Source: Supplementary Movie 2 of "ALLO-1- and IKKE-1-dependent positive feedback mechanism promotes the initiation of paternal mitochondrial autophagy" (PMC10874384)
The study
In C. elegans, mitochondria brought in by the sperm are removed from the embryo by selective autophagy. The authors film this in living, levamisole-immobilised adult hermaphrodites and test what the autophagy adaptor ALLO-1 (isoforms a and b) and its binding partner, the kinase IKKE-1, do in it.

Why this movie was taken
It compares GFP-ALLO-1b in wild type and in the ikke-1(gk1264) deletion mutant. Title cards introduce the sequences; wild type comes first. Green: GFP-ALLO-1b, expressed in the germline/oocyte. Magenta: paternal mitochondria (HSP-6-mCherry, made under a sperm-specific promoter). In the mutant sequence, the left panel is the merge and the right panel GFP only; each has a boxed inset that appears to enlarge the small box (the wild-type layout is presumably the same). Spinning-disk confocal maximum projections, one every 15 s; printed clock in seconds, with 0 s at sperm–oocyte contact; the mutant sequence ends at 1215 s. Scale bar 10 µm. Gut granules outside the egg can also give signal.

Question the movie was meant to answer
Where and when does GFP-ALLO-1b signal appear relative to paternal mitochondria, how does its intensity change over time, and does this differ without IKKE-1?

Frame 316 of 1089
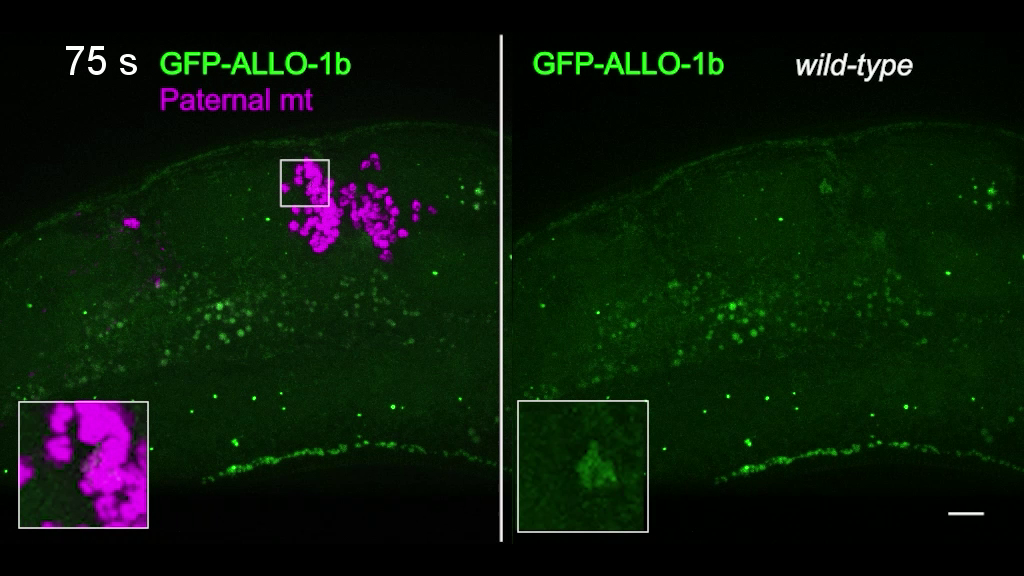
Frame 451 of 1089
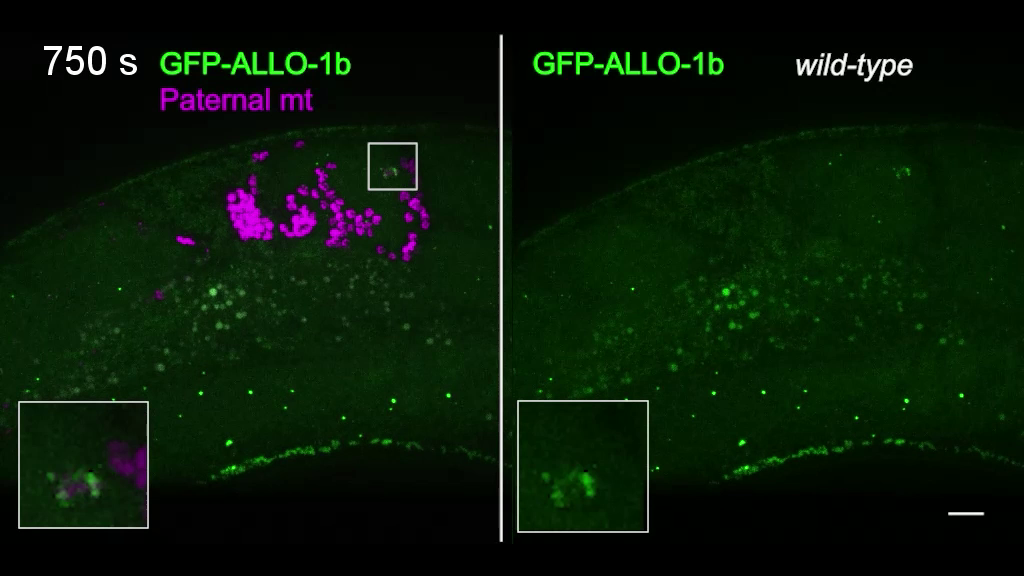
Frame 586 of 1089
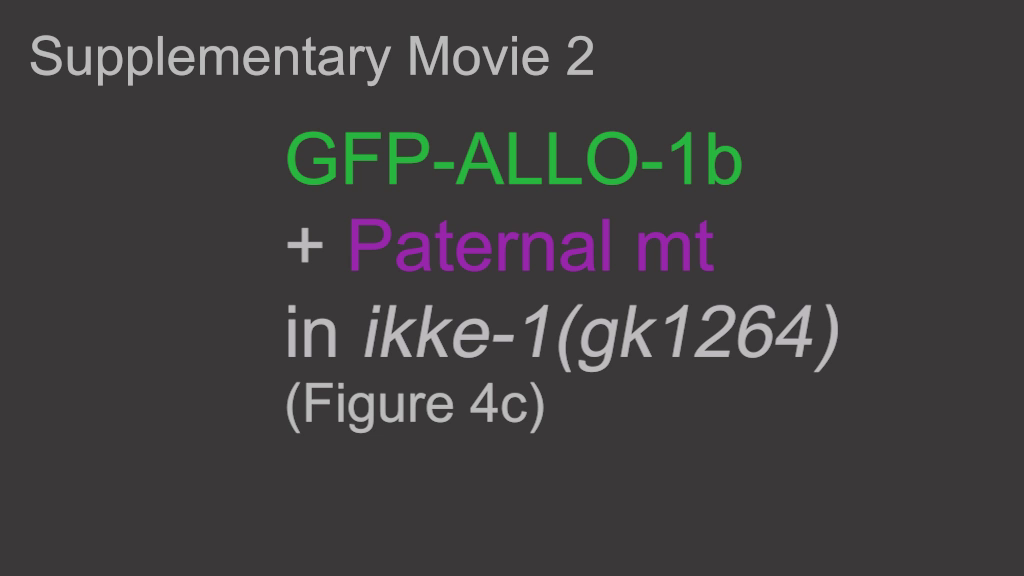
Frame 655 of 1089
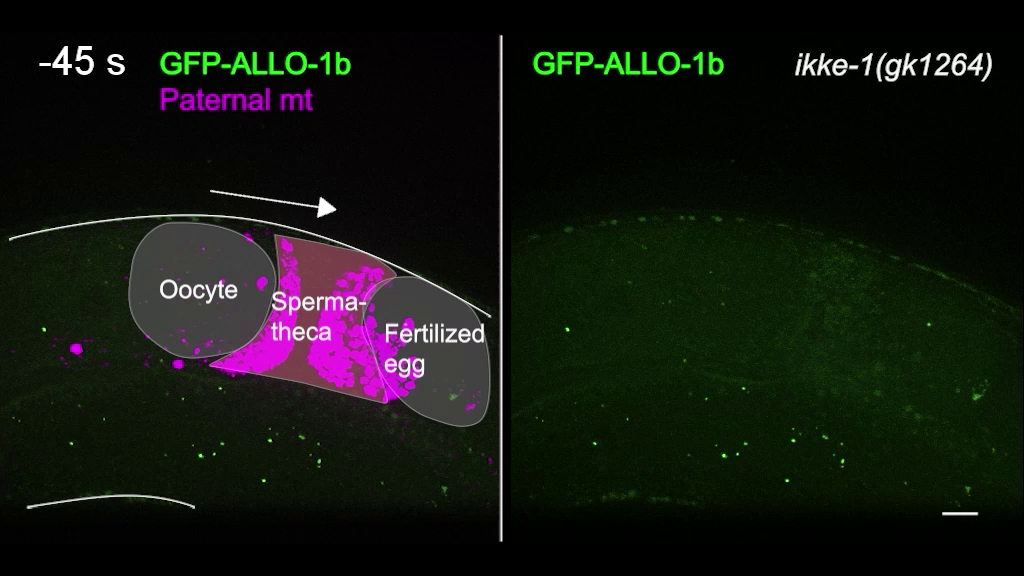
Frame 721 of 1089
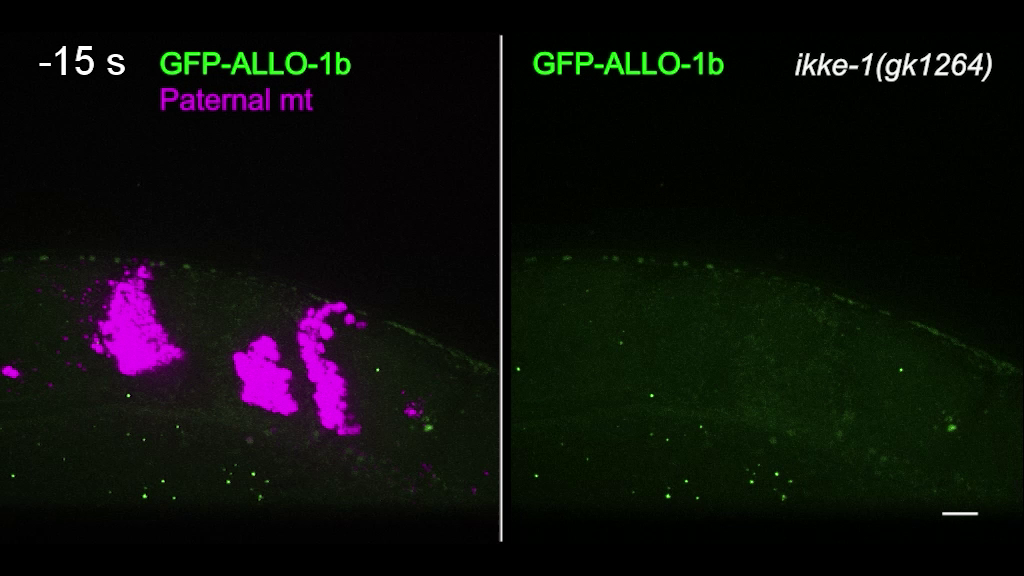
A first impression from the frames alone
ALLO-1b starts on time without IKKE-1, then fails to amplify after about two minutes. Frames: in both eggs a faint ALLO-1b patch is present by 30 s. The mutant peak is about 85% of wild type at 120 s and a little over half at 165-180 s. Wild type then exceeds the display range from 225 s, while the mutant stays at a low plateau even when its mitochondria are sharp (255, 345, 585 s). Known: IKKE-1 binds ALLO-1 and is needed for efficient clearance. Inference: recruitment has a kinase-independent seeding step and a kinase-dependent amplification step, perhaps positive feedback through adaptor-kinase clustering. The mutant field is also dimmer overall in the GFP channel, so a smaller adaptor pool or different display scaling could contribute. However, that alone would not easily give near-equal early values followed by divergence.

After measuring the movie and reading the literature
Without IKKE-1, ALLO-1b arrives but stops accumulating
In the one filmed worm egg lacking the kinase IKKE-1, the protein that tags the father's mitochondria for destruction arrives on time but never builds up to normal levels, which is what the authors themselves reported from this movie; the exact two-minute break does not hold against a second normal egg.

After fertilisation the adaptor ALLO-1b coats mitochondria brought in by the sperm, marking them for autophagy. The first reader proposed that without the kinase IKKE-1 the coat starts on time but is not amplified after about two minutes. The first half holds, the lasting failure holds, and the two-minute break does not generalise.

The test that went against it comes first. Compared with a second wild-type egg, in Supplementary Movie 1, the mutant's total signal is 0.80 of wild type at 45-135 s and 0.71 at 150-345 s, and its peak is 0.48 in both windows. That is nearly one constant factor, the reader's own refutation criterion. That egg also pauses between 150 and 345 s. So a break at 2-3 min is seen against 1 of 2 wild-type eggs. Settings may differ between the movies.

Against the wild-type egg of the same movie, total signal climbs equally at first (43k and 49k at 45-75 s, 113k and 102k at 150-180 s), then wild type reaches 205k by 255-345 s while the mutant stays near 97k. Wild type is clipped from 180 s, so that gap is a lower bound. The most robust result is late: relative to its own early level, signal rises 5.4 and 4.6 times in 2 of 2 wild-type eggs, and 1.2 times in 1 of 1 mutant egg, using best-focus frames. Onset by 30 s is seen in all three.

The best explanation is kinase-independent recognition followed by IKKE-1-dependent accumulation. The movie shows only kinetics, in one mutant egg. The cause comes from the paper: kinase-dead IKKE-1 also lowers the signal, protein level is unchanged on a blot, and a fragment that cannot bind IKKE-1 is recruited weakly. These answer the pool-size rival better than the movie can. Positive feedback is the authors' model; the movie cannot distinguish it from stabilisation, and EPG-7 phosphosite mutants show no obvious clearance defect.

This is not new. The abstract says accumulation, not cargo recognition, is impaired. The Results cite this movie for unchanged onset and impaired further accumulation and then state the two-step hypothesis. Fig. 4c shows the same strips and Fig. 4d the model. The closest outside result that I opened is the mammalian optineurin-TBK1 loop (PMC10907724). What remains is an intensity-time curve from one mutant and two wild-type eggs, and a caution that the early timing varies between eggs. Interest is low because this is the movie's intended result.

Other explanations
1. Smaller adaptor pool or different display scaling (one constant factor). For: against the second WT egg the ratio is near constant to 345 s (0.80 then 0.71); mutant background is dimmer (about 25 against 30 above outside); display settings are not stated. Against: the same-movie pair changes from 1.15 to 0.59; after 700 s the mutant's own rise is 1.2 times against 4.6-5.4, which no scale factor gives; the blot shows equal GFP-ALLO-1b. About 4% as the whole cause; it could well explain the first 6 min.

2. Focus or depth loss in the mutant. For: dips at 720-860 and 1080 s, and lower late signal. Against: flat already at 150-345 s (slope -28) while the cluster is sharp; the paper normalised to HSP-6-mCherry in dissected zygotes. I made no mCherry-normalised curve: the magenta is saturated and overlapped by sperm. About 5% as the whole cause of the late difference in this movie.

3. Egg-to-egg variation. The two WT eggs differ by a factor of 1.4 one way early and 0.78 the other way later. Likely explains the exact break time; not the late gap plus Fig. 4b.

4. Closer packing of mitochondria in WT. For: fewer pixels. Against: integrated WT signal doubles or more after 120 s with area growing from about 1200 to 1650 px. Part of the peak difference at most.

5. Bleaching. Against: same interval, mutant background stays 26-31. Unlikely.

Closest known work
PMC10874384 (the source; opened): same observation, interpretation and movie. Left over: the intensity-time curves, the clipping check, and the finding that the early break is seen against 1 of 2 wild-type eggs.
PMC10907724 (opened, find passages): mammalian OPTN and TBK1 form a positive feedback loop on damaged mitochondria; OPTN recruitment to the autophagosome formation site depends on TBK1. Same logic; differs in organism, adaptor and trigger.
PMC13276154 (opened, find passages): BCAS-3 promotes further ATG-18 accumulation on paternal mitochondria; similar amplification at a later step.
PMC11490886 (not opened; abstract opening only): OPTN-TBK1 feedback for membrane expansion.
Sato et al. 2018 (ALLO-1 and IKKE-1 discovery): seen only as a citation.

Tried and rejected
Break at about two minutes as a general feature: seen against 1 of 2 WT eggs, rejected as general. Constant-factor difference: rejected for the main-movie pair and for late times, not rejected against the second WT egg up to 345 s. Pool normalisation by local background: main-pair divergence stays. Thresholds 5 sd, 15 and 25 grey: same main-pair trend; the mutant's slight early excess at 5 sd (1.15) becomes 0.97 and 0.91. A white-arrow mask removed bright green pixels in Movie 1; limited to the 30 s frame and remeasured. Cluster compaction: half-maximum area showed no steady difference, not claimed. Earlier eggs in each field: too mixed with granules. mCherry-normalised kinetics: not possible with saturated magenta and overlapping sperm. Scale-bar length not recovered by script; source boxes are the same size in pixels in both sequences.

